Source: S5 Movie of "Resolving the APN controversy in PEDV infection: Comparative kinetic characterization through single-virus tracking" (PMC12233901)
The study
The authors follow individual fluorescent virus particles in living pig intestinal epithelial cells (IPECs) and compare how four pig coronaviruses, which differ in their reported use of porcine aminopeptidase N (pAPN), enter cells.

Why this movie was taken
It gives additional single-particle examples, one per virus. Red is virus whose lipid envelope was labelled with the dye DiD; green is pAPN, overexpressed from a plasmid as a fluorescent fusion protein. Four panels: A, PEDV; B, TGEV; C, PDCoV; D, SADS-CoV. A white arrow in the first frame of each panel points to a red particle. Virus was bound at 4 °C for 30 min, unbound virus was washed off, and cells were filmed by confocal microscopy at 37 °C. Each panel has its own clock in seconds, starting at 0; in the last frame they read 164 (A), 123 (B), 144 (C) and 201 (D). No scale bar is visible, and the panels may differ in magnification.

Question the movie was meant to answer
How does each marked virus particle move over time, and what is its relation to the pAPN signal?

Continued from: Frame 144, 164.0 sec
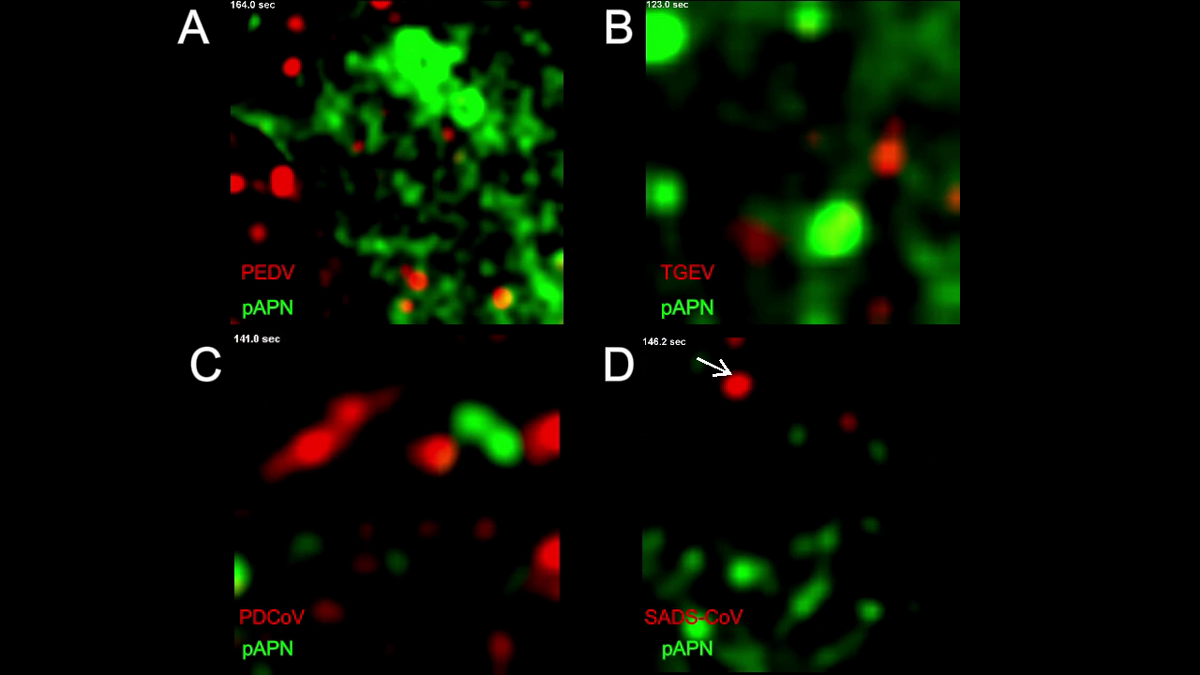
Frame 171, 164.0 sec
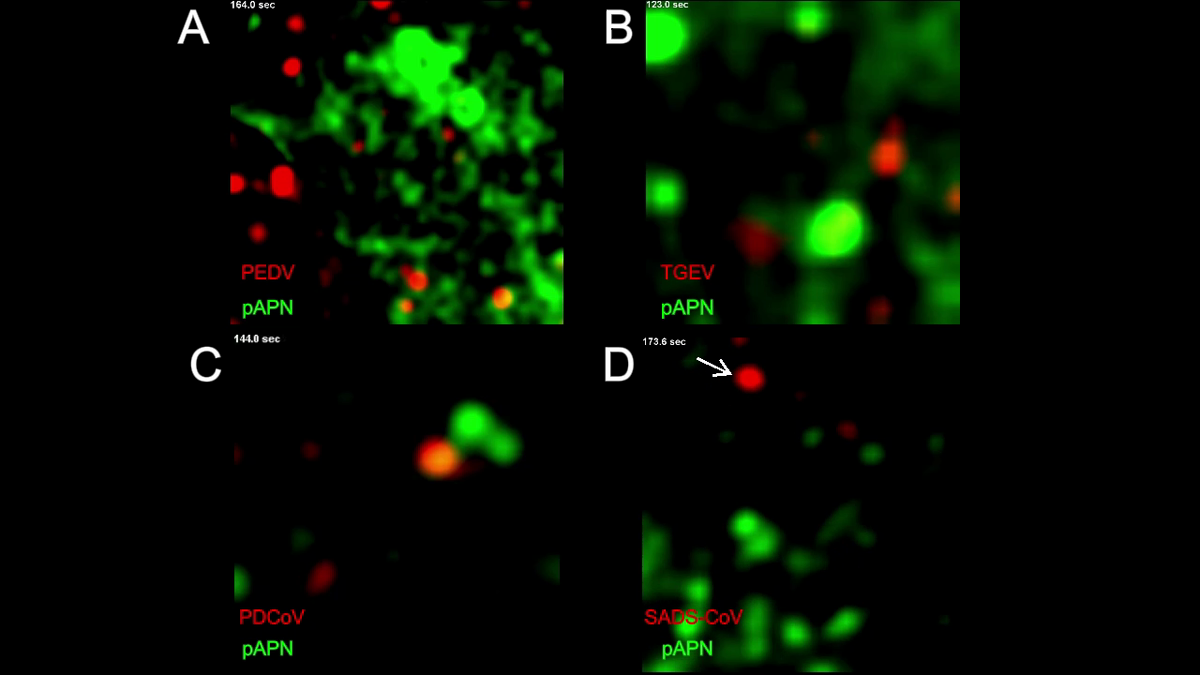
The PDCoV virion ends its recording at 144.0 s docked against the two-lobed pAPN body, and most of its own area overlaps pAPN again. The edge-only overlap at 141.0 s was therefore not lasting separation. Virion and lobes have been seen in contact over about 35 s without visibly merging, except for one time point when the virion's DiD was undetectable; this supports stable tethering or adjoining compartments, though continuity through that gap is inferred. Nearly all other DiD signals drop out at this last time point, so focus probably affects how much overlap is seen.

Marked SADS-CoV holds its place to about 164 s, then makes a small shift, roughly half its own width by 173.6 s, still without detectable pAPN. The nearest pAPN spot drifts partly the same way, but a neighbouring virion does not, so this is probably local movement within a confined site rather than cell drift. Below, the brightest pAPN compartment becomes two-lobed and extends toward the virion without reaching it: pAPN trafficking continues independently of this virion.

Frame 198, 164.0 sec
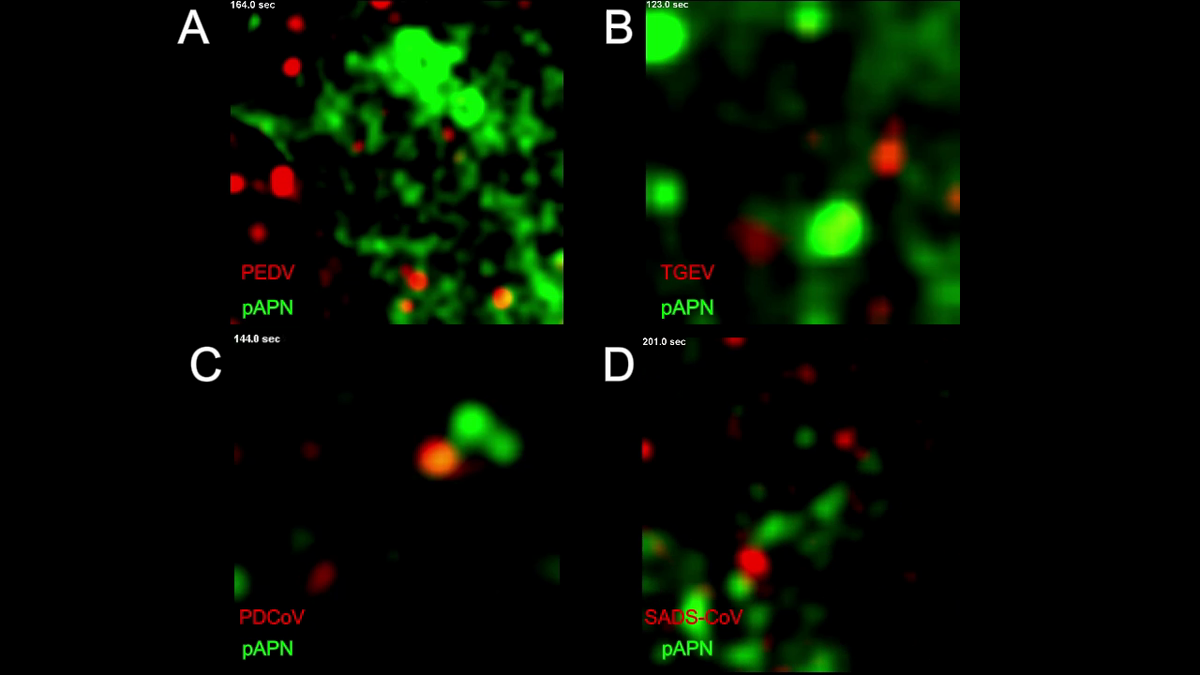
The marked SADS-CoV virion finally leaves its long-held site and runs in among the pAPN compartments. It shifts by almost its own width to 176.7 s; by 179.7 s the site is empty and a similarly bright particle, probably the same virion, lies almost five widths away against a pAPN body. It pauses to 182.8 s, runs on by about half that distance to 185.8 s, then doubles back by 188.9 s and nearly halts. A neighbouring virion barely moves, so whole-cell drift cannot explain the run. Fast runs with a pause and a reversal fit motor-driven transport of a virus-containing vesicle, probably on microtubules, though neither is labelled. My earlier reading of the small shift as confined movement now looks wrong; it was probably the start of departure. Identity is inferred: the long jump falls between two samples, and several other DiD particles brighten from 179.7 s, suggesting a focus change.

No pAPN travels with the virion: none is detectable on it at 185.8 s, between pAPN bodies. Overlap otherwise appears at its edges or along a faint DiD tail, except at 198.0 s, when a pAPN body covers about half of it before separating by 201.0 s. This suggests pAPN-independent transport into a neighbourhood crowded with pAPN compartments, without proving how the virion entered.

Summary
Virions bound in the cold stay confined on or just inside the warmed cell, then most likely enter the trafficking system, while pAPN carriers move throughout. Times are panel clocks. The PEDV virion crept about one width along a pAPN-rich edge from about 51 to 72 s, left by 75.7 s, then moved in stop-and-go steps to about 147 s and paused. Its pAPN overlap fell away in transit and returned where the pAPN mesh is denser. TGEV stayed put while pAPN carriers repeatedly touched it. A double-positive body left by 86.1 s, travelled about five widths by 104.5 s, touched a large pAPN carrier and turned back, while pAPN-poor DiD reappeared intermittently at the old site to 123.0 s. PDCoV left one pAPN body by 97.0 s, moved with a smaller pAPN spot from 99.9 s, then docked by 108.7 s against a larger pAPN body without visibly merging. SADS-CoV stayed pAPN-negative and nearly still until about 164–174 s, then jumped almost five widths between 176.7 and 179.7 s, paused, ran again to 185.8 s and doubled back. Fast runs suggest motor-driven vesicles, but neither motors nor vesicles are labelled.

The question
The movie answers partly. All four tracks show confinement followed by displacement. PDCoV (99.9–105.8 s) and the TGEV body (86.1–123.0 s) give the best evidence of joint movement: pAPN peaks above the surroundings move with the virion, although the TGEV peak varies and cannot be separated from neighbouring carriers at 92.2 s and 101.4–104.5 s. The pAPN that first shifted with TGEV stayed behind, and the marked TGEV virion's identity is uncertain after 76.8 s. PEDV begins and ends with overlap, but pAPN over it is mostly no stronger than in the mesh around it, so this shows proximity rather than shared transport. SADS-CoV runs without pAPN; one pAPN body half covers it at 198.0 s and separates by 201.0 s. This equally bright virion gives almost no pAPN signal at its original site, so channel bleed-through does not explain the other overlaps. Overexpression, focus changes and one virion per virus prevent conclusions about receptor use, internalisation or fusion.

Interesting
1. Virions wait, then run abruptly. The wait could be the time needed for uptake or for a vesicle to engage a motor. I am confident of the pattern, but not of its cause or of differences between viruses; the SADS-CoV jump falls between two samples. Many tracks with nocodazole, a dynein inhibitor or dynamin inhibition, plus an acid-sensitive virus dye to time internalisation, would test this.

2. PDCoV is seen against a two-lobed pAPN body over about 35 s (108.7–144.0 s), except at 138.1 s, when its DiD is undetectable and then returns in place. This could be endosome tethering before fusion, or adjoining parts of one compartment. Confidence is moderate for contact and low for mechanism. Rab5, EEA1 and Rab7 markers with faster three-dimensional imaging would separate these.

3. DiD forms strands near PDCoV (73.5, 102.8 s). They could be labelled host membrane after dye transfer or fusion, crowded virions, or motion blur. Confidence is low, because DiD signals dip about every 12 s, probably through focus or acquisition. Labelling the nucleocapsid separately and blocking endosome acidification would test whether strands contain virus and require acid-dependent fusion.

